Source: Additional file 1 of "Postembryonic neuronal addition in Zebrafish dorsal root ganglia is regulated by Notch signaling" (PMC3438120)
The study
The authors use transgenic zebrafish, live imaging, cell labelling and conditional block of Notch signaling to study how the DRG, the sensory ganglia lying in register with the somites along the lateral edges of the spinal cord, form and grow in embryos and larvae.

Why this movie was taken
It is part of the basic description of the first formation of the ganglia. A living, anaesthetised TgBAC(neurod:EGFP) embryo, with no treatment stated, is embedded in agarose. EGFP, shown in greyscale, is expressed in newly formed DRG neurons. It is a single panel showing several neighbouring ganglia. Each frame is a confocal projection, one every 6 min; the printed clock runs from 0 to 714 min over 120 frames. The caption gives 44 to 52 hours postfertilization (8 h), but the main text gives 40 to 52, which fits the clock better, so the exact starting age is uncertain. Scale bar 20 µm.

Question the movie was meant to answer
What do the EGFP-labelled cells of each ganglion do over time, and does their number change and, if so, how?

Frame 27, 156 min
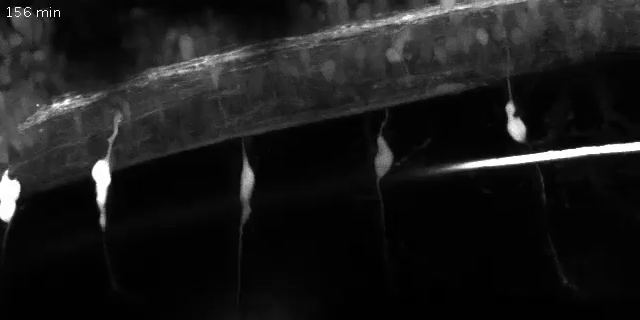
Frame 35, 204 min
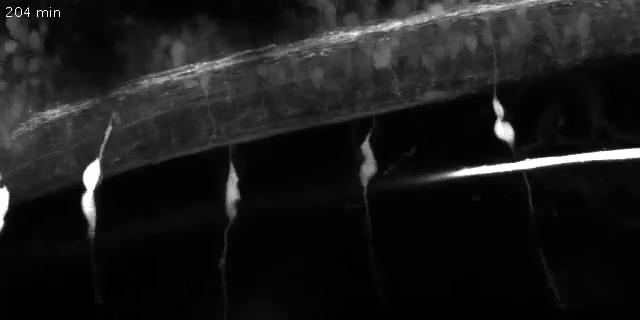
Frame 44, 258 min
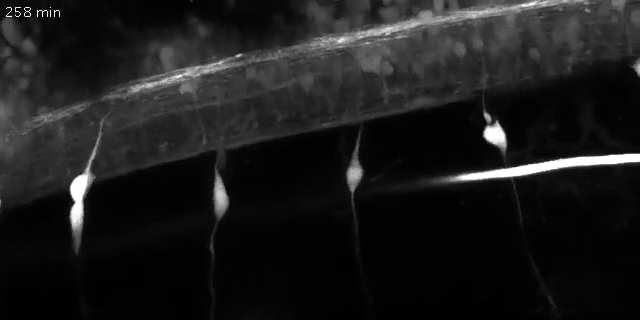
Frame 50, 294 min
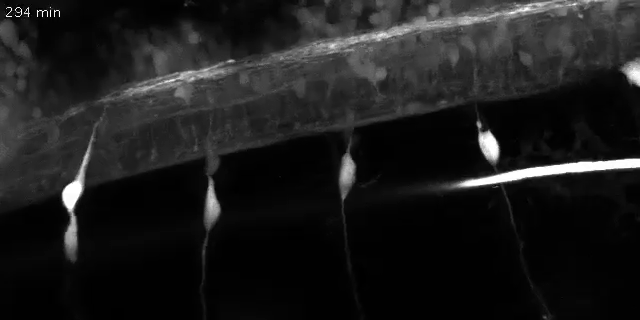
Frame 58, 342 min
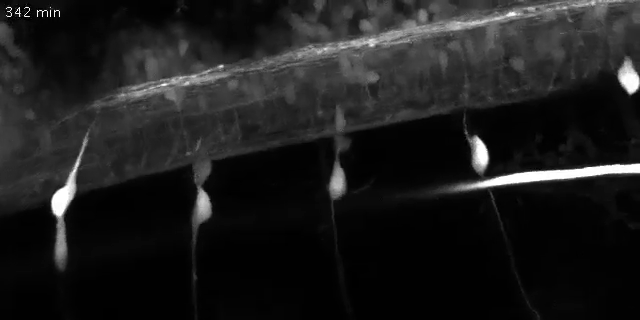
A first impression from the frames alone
Four ganglia converge on the same layout, a newer cell on the cord side and an older one peripheral, possibly in a segment-by-segment wave. In the third, fourth and nerve-side ganglia a faint body becomes detectable on the cord side at about 222-234, 282-294 and 414 min, and it brightens in line with the older cell. By the end the second ganglion also holds a bright cord-side cell above a dim peripheral one. The frames never show how that pair arose, but its layout matches the third and fourth. The second ganglion may therefore have been recruited first, before or around its pinching at 174-204 min, with the bright cell hidden over the founder. The order would then run second, third, fourth, nerve-side, with gaps of about 1-2 h between the three timed segments. Zebrafish somites form roughly every 30 min, so this would be slower than somitogenesis. No rounding or cleavage is seen. The progressive order is observed in only three segments, and head-to-tail direction is not marked.

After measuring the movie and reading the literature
New ganglion neurons appear on spinal-cord side
In three neighbouring sensory ganglia of one zebrafish embryo, each newly glowing neuron appeared on the spinal-cord side of an older one, but the timing between ganglia was uneven and does not show a steady segment-by-segment wave.

Three tests that the claim needs cannot be run: numbered segments in more embryos, a nuclear marker, and photoconversion of the first neurons. A fourth, regular spacing, came out against it.

Zebrafish dorsal root ganglia start with one or two neurons and gain more. The first reader proposed that four ganglia reach one layout, newer cell on the cord side and older cell peripheral, in a segment-by-segment wave.

The position holds where an onset can be seen. In 4 of 4 timed additions, in three ganglia of one embryo, a faint body appears in place on the cord side and brightens over hours. The older cell does not halve in the third or fourth ganglion, though it shrinks mildly beside the nerve. This speaks against division of the labelled neuron; division of an unlabelled progenitor beforehand stays possible. 'Bright over dim' holds in three of four ganglia and fails beside the nerve.

The wave is weak. A rise of 20 grey levels comes at 264-300, 312-330 and 420-432 min, but a rise of 100 at 396-414, 414-426 and 540-570 min. The third and fourth ganglia brighten almost together, so part of their apparent one-hour gap may be easier detection on black. The nerve-side ganglion lags by about 1.5-2.5 h. Three onsets fall in this order by chance one time in six. The leftmost ganglion already has two cells and the rightmost keeps one with a late process, which suits a gradient, but the leftmost lacks a sharp axon until about frame 18, later than its neighbours.

The second ganglion stays open. Its body is larger than most single founders at clock 0 and shows no step at the pinch, which favours a pair from the start, but it is saturated and grows gradually. Pinching itself proves nothing, since the nerve-side and fourth ganglia pinch and re-round.

The paper's Figure 1D, made from this experiment, already marks original peripheral neurons and added cord-side neurons, and its text says that new neurons switch on GFP and do not divide. In the passages read it gives no timing between ganglia. An anterior-to-posterior order of DRG development is in print (PMC6362287; also). What is left is small: uneven second-neuron onset times in three ganglia of one embryo, compatible with that gradient. Cause, lineage and axial direction are untested, and the two other movies opened cannot test them.

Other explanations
(1) Independent onset per ganglion, ~35%. For: three onsets fall in left-to-right order by chance 1 in 6; unequal gaps. Against: published anterior-to-posterior maturation; leftmost and rightmost ganglia fit a gradient by cell number.
(2) Detection bias: G3's new cell first shows on black below the cord edge, G4's and N's over grey cord. For: G3-G4 gap shrinks with threshold. Against: N lags at every threshold. Probably explains part of the G3-G4 gap only.
(3) Division of the older labelled neuron, ~4%. For: no nuclear marker, 6-min frames, mild area fall in N. Against: G3 and G4 founders do not halve, no rounding, newcomer starts faint. Division of an unlabelled progenitor beforehand is not excluded: Figure 2B and file 3 show such a division.
(4) A labelled cell moving into the imaged depth, ~6%. For: projections only. Against: slow rise over about 3 h in three ganglia.
(5) G2's second cell arose or brightened during the movie, as the reader proposed, ~35%; two overlapping cells from clock 0, ~60%. Body area cannot decide because of saturation.

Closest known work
Nearest: PMC6362287 (opened passages): 'DRG development occurs in an anterior to posterior fashion', pioneer axon entry graded at 56 hpf. Same axial gradient; differs in scoring axons of first neurons, not the second neuron. PMC3438120 (opened, source): same cells and layout in Fig. 1D; no timing between ganglia found. PMC5333849 (opened passages): Hu+ DRG cells in a few anterior-trunk cells at 36 hpf, substantial posteriorly only at 48 hpf; counts, not per-ganglion onset. PMC5397050 (opened passages): anterior DRG first to send axons into the cord at 52 hpf. PMC3646935 (opened passages): anterior/posterior DRG differences in hdac1 mutants. PMC6489353 (opened passages): mouse, not informative. Left as new: onset times of the second neuron in three neighbouring ganglia of one embryo.

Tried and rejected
Withdrawn: my statement that G2 is nearly double a founder at clock 0; a check counted processes, its G3 values from frame 40 include the cord and its N values before frame 46 include the nerve. A check replaces it. Rejected: regular 1-2 h wave; pinching as evidence of a new cell. Not used: +10 threshold and wide-ROI 5-SD onsets, which caught processes or the cord edge (G3 at 90 min, N at 330-360 min). No founder-dimming rate claimed, because kymograph columns mix cells late on. Axial direction could not be fixed from the pixels. Needed but impossible here: numbered segments, more embryos, a nuclear marker, photoconversion.

